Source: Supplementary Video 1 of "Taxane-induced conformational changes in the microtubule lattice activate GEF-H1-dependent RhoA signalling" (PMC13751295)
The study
The authors use cultured human and mouse cells and purified proteins to ask whether drugs that bind and stabilise microtubules, such as taxanes, affect signalling by the small GTPase RhoA and the actin cytoskeleton in cells that are not dividing.

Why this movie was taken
It is one of a set of live recordings of actin in different cell lines given a microtubule drug or a control. Here, MDA-MB-231 human breast cancer cells stably express Lifeact-mCherry (label "LifeAct-mCh"), which marks filamentous actin. Single panel, shown in inverted grey, so darker means more signal. Cells were filmed by spinning disc microscopy for 10 min before 10 µM paclitaxel was added, then for about 1 h more. The pink border and "+PTX" mark the frames after addition. The clock is hh:mm, from 00:00 to 01:10; 36 frames, so about 2 min apart (the methods state 1 min for actin imaging). Scale bar 20 µm. Whether these cells were serum-starved is not stated clearly.

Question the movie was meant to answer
Do the cell's shape and its filamentous actin change after paclitaxel is added, and if so how and when?

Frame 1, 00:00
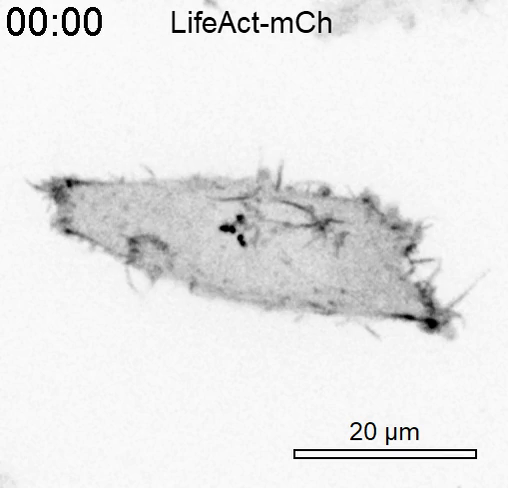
This MDA-MB-231 cell, a mesenchymal-like breast cancer cell, holds its shape by balancing actin that pushes the membrane outward against actomyosin that pulls inward on its adhesions. RhoA sets much of the pull: through formins it promotes filament assembly, and through ROCK it activates myosin II. Microtubules feed into this balance. In other work, they hold the RhoA activator GEF-H1 inactive on their lattice, and depolymerising them releases it and drives contraction. Whether paclitaxel, which stabilises microtubules, also changes RhoA output in a non-dividing cell is what the experiment asks; neither microtubules nor RhoA is visible here, only filamentous actin through Lifeact.

Before drug, the cell is spread and elongated, nearly 50 µm long, and looks weakly contractile: most of its interior carries diffuse Lifeact, partly unbound probe, with few long stress fibres. Filaments concentrate at the corners, where short bundles run along the edges into dense spots that are probably anchored at adhesions. Filopodia and small ruffles stud the broader end, suggesting active protrusion, though one frame cannot show direction of travel. Inside, a few bundles converge on a star-shaped node, and a curved actin patch sits near one side, perhaps a ruffle. The compact central puncta could be actin-rich vesicles, invadopodia or probe aggregates.

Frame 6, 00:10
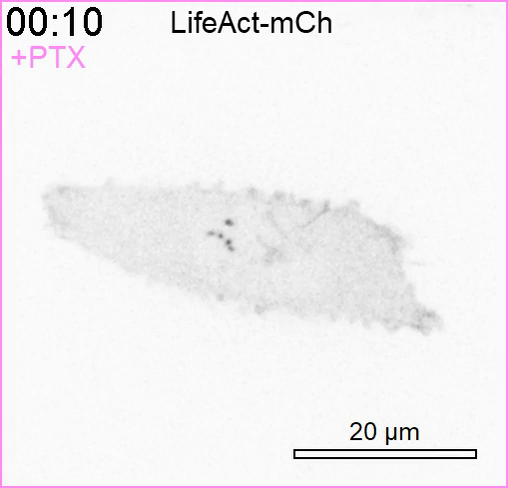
Before paclitaxel, the cell rebuilds small actin structures within minutes while its body stays about 46–48 µm long and anchored at its corners. Its edge bundles persist, but filopodia come and go, the internal star-shaped node disperses, and the curved side patch is gone by 00:06, which favours a transient ruffle. A new cluster beside the central puncta grows by 00:08 into a rosette several micrometres wide with radiating bundles, probably a dorsal ruffle built by local Arp2/3-driven assembly. The puncta outlast all this and keep the same places, so they are not fast-cycling actin; aggregates, tethered vesicles or long-lived invadopodia all remain possible. The broad end bows inward between its corners, so my earlier suggestion of protrusion there looks too strong.

At 00:10, the first frame with drug, Lifeact dims to about a third everywhere at once, including the puncta, which stay sharp. A change in illumination or exposure explains this better than filament loss or defocus. Against that dimmer body the rosette has shrunk to a small remnant, a loss no faster than the turnover seen before drug. The cell is still about 46 µm long, so no contraction can be claimed yet.

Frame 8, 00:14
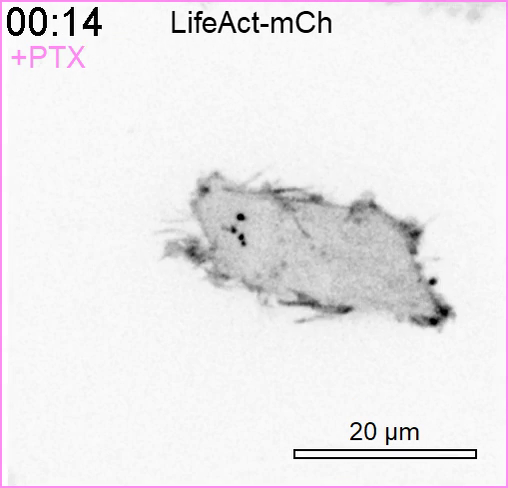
The cell loses its hold at the narrow end and recoils. Between 00:10 and 00:12 that end pulls in by roughly 15 µm, shortening the body from about 46 to 31 µm, while the broad end and the central puncta stay where they were. The cell does not widen, so its spread area falls by nearly a third. Such a fast, one-sided collapse suggests that tension already stored in the cell, or newly raised by myosin II, exceeded what the rear adhesions could bear.

By 00:14 shortening has stopped and filamentous actin is organised at the periphery: bundles up to about 8 µm long line both flanks, dense foci mark the broad-end corners, and the dorsal rosette is gone. Thin fibres trail from the retracted end, probably retraction fibres, beside a small new protrusion. The stable puncta darken too, so the overall signal gain is restored exposure, but the new edge bundles are not explained that way.

Paclitaxel-driven RhoA–ROCK activation fits well. In companion recordings, paclitaxel strips GEF-H1 from microtubules within a minute in U2OS cells and shrinks 1205Lu and HT1080 cells within a few minutes, whereas discodermolide causes no recoil in this same line; elsewhere, taxane contraction needs GEF-H1 (PMC13559774). Spontaneous tail release remains possible for one cell, but the timing makes it less likely.

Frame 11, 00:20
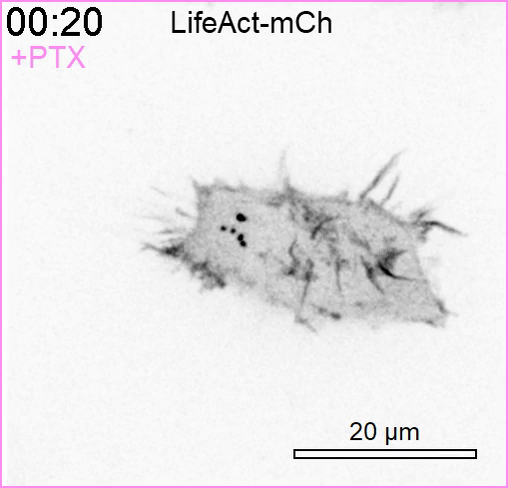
After its recoil, the cell does not contract further: its body stays about 32 µm long while it redirects filamentous actin from the edges into many short, fast-changing structures. By 00:16 two actin patches appear just inside one flank, one bearing a spike. By 00:18 such patches spread across the broad half, and by 00:20 they have sharpened into curved bundles and tapered spikes several micrometres long. These resemble dorsal ruffles and membrane folds more than stress fibres. Meanwhile thin, filopodium-like protrusions up to about 7 µm long project from the edge.

Shortening probably left slack membrane, and lower membrane tension could favour Arp2/3-driven ruffles and formin-driven spikes. It is not required, though: the pre-drug rosette shows the cell could already do this, and a companion discodermolide-treated cell of the same line carries such patches throughout without any recoil. Here they are simply more widespread than before.

The flank bundles and broad-end foci have shrunk, so they were transient rather than the start of lasting stress fibres. RhoA activation remains possible through formins and could still hold the cell short, but sustained contraction beyond the recoil is not visible.

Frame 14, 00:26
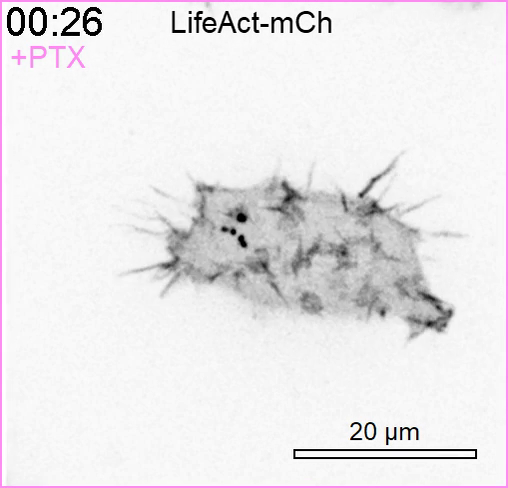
The cell has settled into continuous dorsal actin turnover without further shortening: filaments are assembled and dismantled within a frame or two while the cell outline barely moves. The curved bundles of 00:20 are gone by 00:22, replaced by a thick arc and rounded patches, and these differ again at 00:24 and 00:26. Such lifetimes fit Arp2/3-driven ruffles far better than stress fibres. A mottled, roundish patch about 3 µm across near one flank could be a ruffle closing into a macropinocytic cup, though no vesicle is seen forming.

One change builds steadily. At a broad-end corner, short finger-like bundles appear by 00:22, thicken, and by 00:26 converge on a dense tip. The cell is probably reinforcing an anchored corner or folding membrane there; local RhoA activity could contribute. The recoiled end fills out into a small lobe with filopodia up to about 6 µm long, so it is protruding again rather than continuing to retract.

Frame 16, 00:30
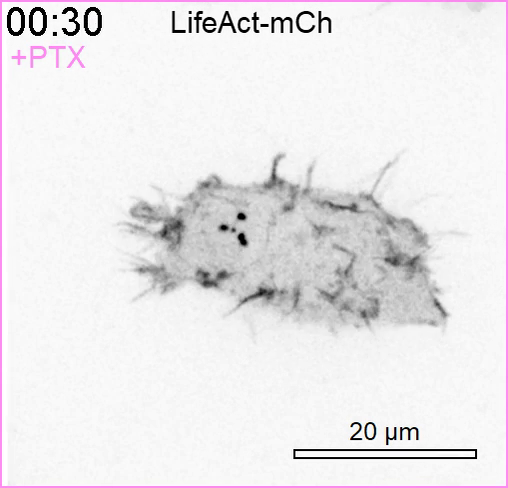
The cell begins to re-spread from the end that recoiled while it keeps turning over its cortical actin. Between 00:26 and 00:30 that end moves out by about 4 µm, the body lengthens from about 33 to 37 µm, and spread area grows by roughly a fifth. Actin there gathers into two tufts, one with a looped ruffle, so branched, Arp2/3-driven protrusion probably drives the advance, along the thin fibres left by the recoil.

More of the filament-rich structures now lie near the edge. The central bundles of 00:26 fragment by 00:28, and by 00:30 much of the middle is clear while patches and short bundles line both flanks. Spikes that cross one flank at 00:28 have shortened or gone two minutes later. A protrusion on the opposite flank is kinked, then hooked, so it is probably a free, flexible filopodium rather than an anchored retraction fibre.

The broad-end corner loosens: its converging bundles thin and leave a smoother, flatter wedge with one short edge bundle. That corrects my earlier idea of lasting reinforcement; a transient membrane fold fits better. The mottled patch disappears too, with no vesicle resolved. Whatever held the cell short is giving way to protrusion, but RhoA's contribution is unresolved.

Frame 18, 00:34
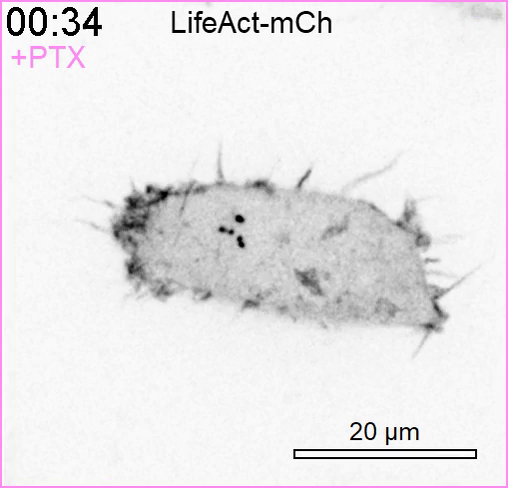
The cell continues to re-spread from the end that recoiled, turning that former tail into a broad, ruffling front. At 00:32 the larger tuft there becomes a dense ruffle, with a fan of spikes and a rounded actin patch behind it. By 00:34 the gap between the two tufts has filled in, and filamentous actin forms a nearly continuous, folded rim about 11 µm across. Between the tufts the body edge has advanced about 4 µm since 00:30 and the front as a whole about 2 µm, while the opposite corner stays anchored, so the cell lengthens from about 37 to 39 µm. Branched Arp2/3-driven assembly, probably under Rac, best explains a rim like this.

Meanwhile most dorsal bundles disappear, leaving a triangular patch and a few faint ones. Spreading may be taking up slack membrane, which would fit the low-tension idea, though actin could also simply be redeployed to the front.

The regained length shows that the recoil was not the start of sustained contraction. It does not exclude raised RhoA activity, which could have been brief or could now be balanced by adhesion and protrusion.

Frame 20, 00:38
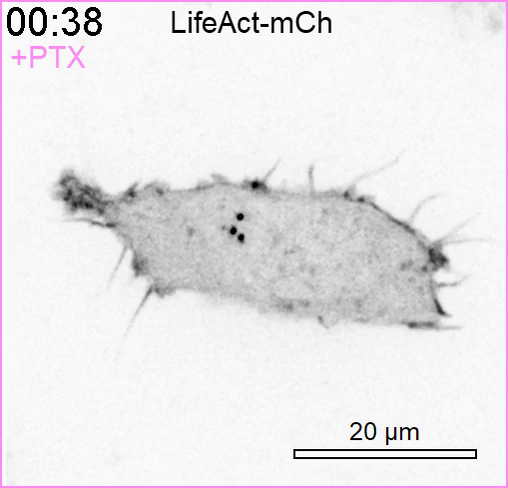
The cell concentrates its re-spreading into one narrow lobe instead of advancing along the whole former tail. By 00:36 the broad folded rim has broken up, leaving scattered tufts and a tapered sheaf of filaments about 6 µm long at one corner. By 00:38 that corner carries a blunt, densely ruffled lobe that has advanced about 6 µm in two minutes, and the cell is about 45 µm long, essentially its length before recoil. The broad front I described at 00:34 was therefore short-lived. Probably bundled spikes gave way to Arp2/3-driven branching behind an advancing tip, with Rac activity narrowing to that corner.

The triangular dorsal patch is gone by 00:36, and the body is nearly clear of bundles, consistent with spreading taking up slack membrane. At the broad end, thin bundles now line one flank and the inward-curved edge between corners, suggesting renewed tension between anchored points. This moderate, local change could involve RhoA, but the recovered length argues against dominant whole-cell contraction.

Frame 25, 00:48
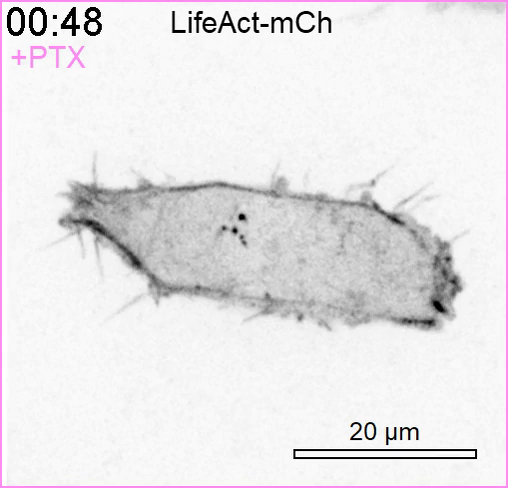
The cell shifts from mainly ruffling to building lasting peripheral actin cables, while its length stays near 45–46 µm. At 00:40 the narrow lobe widens into a two-pronged ruffle, which then thins as filaments gather along the neighbouring edges. By 00:44 one flank carries a nearly continuous cable. A second follows the inward-curved edge behind the lobe and thickens through 00:48 into a bundle about 12 µm long. These outlast the earlier post-drug structures, and the smooth concave edge suggests a line under tension between anchored points. Formin-built filaments pulled by myosin II would fit, so the cables add to the recoil as evidence for raised RhoA output. A companion discodermolide-treated cell of this line builds no such cables. Re-spreading could also load the edge mechanically, and neither RhoA nor myosin is visible.

The broad end's inward-curved edge fills with ruffles from 00:42 and advances about 2 µm, so protrusion persists beside the cables. The central puncta look smaller by 00:48 but keep the same positions, so they are probably held in place; their size alone does not tell vesicles, invadopodia and aggregates apart.

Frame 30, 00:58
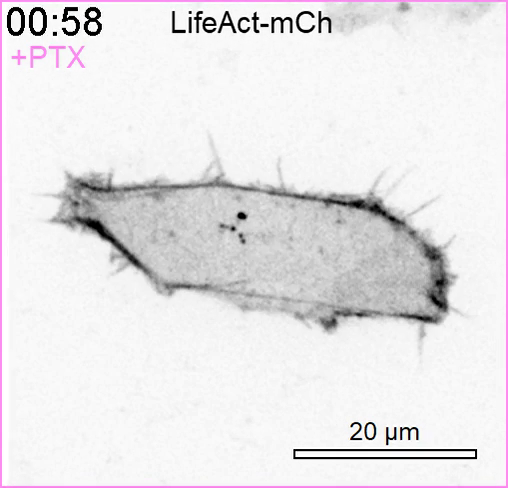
The cell now shifts from protrusion toward a contractile-looking cortex, joining its separate actin cables into a belt around much of its edge. The ruffles I described advancing at the broad end thin by 00:54, and a smooth, curved cable spreads along that edge. By 00:56 it ends among three dense foci near the corner, probably adhesions where bundles anchor; by 00:58 these partly merge into a thick rim. On the adjoining flank, the corner bundle lengthens from about 5 to 12 µm, and bows inward at 00:56, as a loaded cable would. From 00:50 a thin, straight fibre also runs about 30 µm along this flank from one anchored corner to the other, just inside a ruffled margin. It cuts straight across instead of following that margin, so it is the closest thing yet to a stress fibre.

The cable behind the narrow lobe has lasted more than 10 minutes, and body length stays near 45 µm, so any added tension is resisted by adhesions. Formin assembly and myosin II pulling under RhoA, with less Rac-driven branching, would fit. This strengthens the case for raised RhoA output, but re-spreading alone could also build such cables. Filopodia and small ruffles persist, so protrusion is reduced rather than abolished.

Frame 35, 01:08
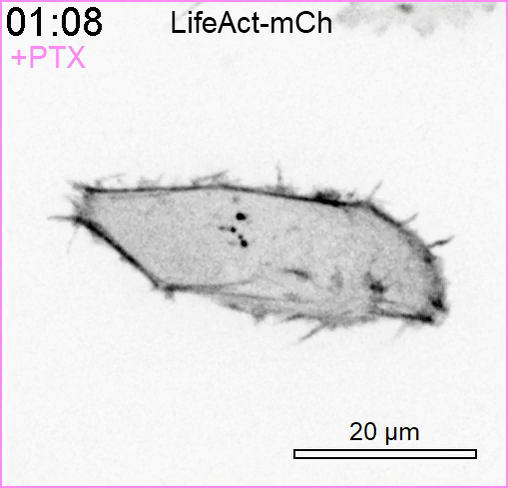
The cell keeps strengthening its contractile-looking cortex on most sides while one flank breaks back into ruffling, so the two actin programmes coexist locally. Beside the corner bundle, a small ruffle enlarges from 01:00 and by 01:02 forms a rosette about 5 µm wide with spikes inside and outside the edge. By 01:04 it has opened into curved bundles, which fragment by 01:08. Such turnover resembles the earlier dorsal ruffles and probably reflects local Arp2/3-driven assembly. The corner bundle shortens from about 12 to 6 µm, and the long straight fibre along that flank gives way to several thin fibres splaying inward from its far corner, so the belt I described is not stable all round.

Elsewhere, the cable behind the narrow lobe has now lasted over 20 minutes, the opposite flank's cable thickens, and the broad-end foci thin except near the corner. The narrow lobe loses most of its ruffle after 01:06 and draws back by about 1.5 µm, taking the body from about 45 to 43 µm: adhesions still balance most of the tension, with a slight net pull inward. A RhoA response remains plausible, but without a RhoA or myosin readout it is unproven.

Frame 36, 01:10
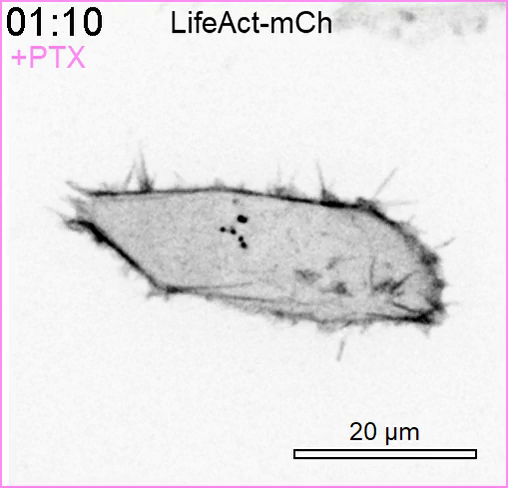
The cell ends the recording with both actin programmes still running: lasting cables under apparent tension on most sides, and fast-changing filaments near the broad end. The cable behind the narrow lobe and the one along the opposite flank persist, and body length stays near 43 µm, so adhesions still balance most of whatever tension the cables carry. Within two minutes the dorsal patches near the broad end become spikes and small folds, and two bundles converge on the corner, which could be new anchoring or another brief fold. The ruffling flank loses most of its spikes, while straight filopodia about 4 µm long rise from the opposite flank, beside the cable.

Overall, this cell recoiled just after paclitaxel was added, re-spread, then built peripheral cables from about 30 minutes after drug. Companion recordings show fast shrinkage and partial re-spreading in two other paclitaxel-treated lines, but neither recoil nor cables in a discodermolide-treated cell of this line, so a paclitaxel effect is likelier than spontaneous tail release. Raised RhoA output through formins and myosin II is the best-supported explanation, although this movie has no RhoA readout and follows one cell.

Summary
The cell sets its shape by balancing actin-driven protrusion against actomyosin tension held by adhesions. RhoA promotes tension through formins and myosin II, and in other work microtubules restrain it through GEF-H1. Before drug (00:00–00:08), the cell stayed about 46–48 µm long, anchored at its corners, while filopodia and ruffles turned over. Paclitaxel frames begin at 00:10. Between 00:10 and 00:12 the narrow end recoiled about 15 µm, leaving the cell about 31 µm long with nearly a third less spread area. Edge bundles appeared by 00:14 but soon shrank, and from 00:16 to 00:28 short-lived interior actin ruffles and spikes dominated. Re-spreading began between 00:26 and 00:30, the recoiled end became a ruffling front, and the cell reached about 45 µm by 00:38. From 00:40 filamentous actin gathered into peripheral cables, joined from 00:50 by a thin straight fibre running about 30 µm between corners. The cables behind the narrow lobe and along one flank lasted to 01:10, while ruffling continued locally and length eased to about 43 µm.

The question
Shape and filamentous actin both change after paclitaxel. Shape changes within about two minutes but mostly reversibly: recoil at 00:12, recovery by 00:38. Actin changes in two phases: widespread interior structures (00:16–00:28), then thick, persistent edge cables, clear at 00:48 and 01:10 and absent at 00:00. Actin that stays dense for several minutes ends at about six times its pre-drug area.

The movie itself has no control, but companion recordings point to the drug. In 1205Lu and HT1080 cells paclitaxel causes shrinkage within one to five minutes and then partial re-spreading; DMSO does not shrink 1205Lu cells. A discodermolide-treated cell of this same line loses area only slowly, does not recoil, and builds no lasting cables. In U2OS cells paclitaxel strips GEF-H1 from microtubules within a minute, and elsewhere taxane contraction and myosin phosphorylation depend on GEF-H1 and RhoA (PMC13559774). So the recoil and the cables together probably reflect RhoA-driven contractility. What stays open is how much of the cables comes from re-spreading, and why the contraction reverses; this is one cell, with no RhoA or myosin readout and no vehicle control in this line.

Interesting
1. The cell regains nearly its original tapered reach at the narrow end, to within about 1–2 µm (compare 00:00, 00:48 and 01:10). It may follow the thin fibres left by the recoil, or matrix left behind. The position match is clear, the cause a guess. Test by labelling adhesions and matrix, or using uniform micropatterns.

2. The central puncta hold the same places to within about 0.3 µm while the tail recoils and returns. Their size fluctuates, smaller around 00:48 and larger again by 01:04, without rearranging, so it does not identify them. They could be invadopodia, tethered vesicles or probe accumulated in lysosomes. Position is certain, identity is not. Test with Tks5 or cortactin, a lysosome marker and a gelatin degradation assay.

3. Interior actin is most widespread when the cell is shortest and mostly clears on re-spreading, which could mean control by membrane tension. Confidence is low: a rosette formed before drug, patches returned from 01:00 near full length, and the discodermolide-treated cell carries such patches throughout without recoiling. Test with a membrane-tension probe, hypotonic stretch, and Arp2/3 or ROCK inhibition.

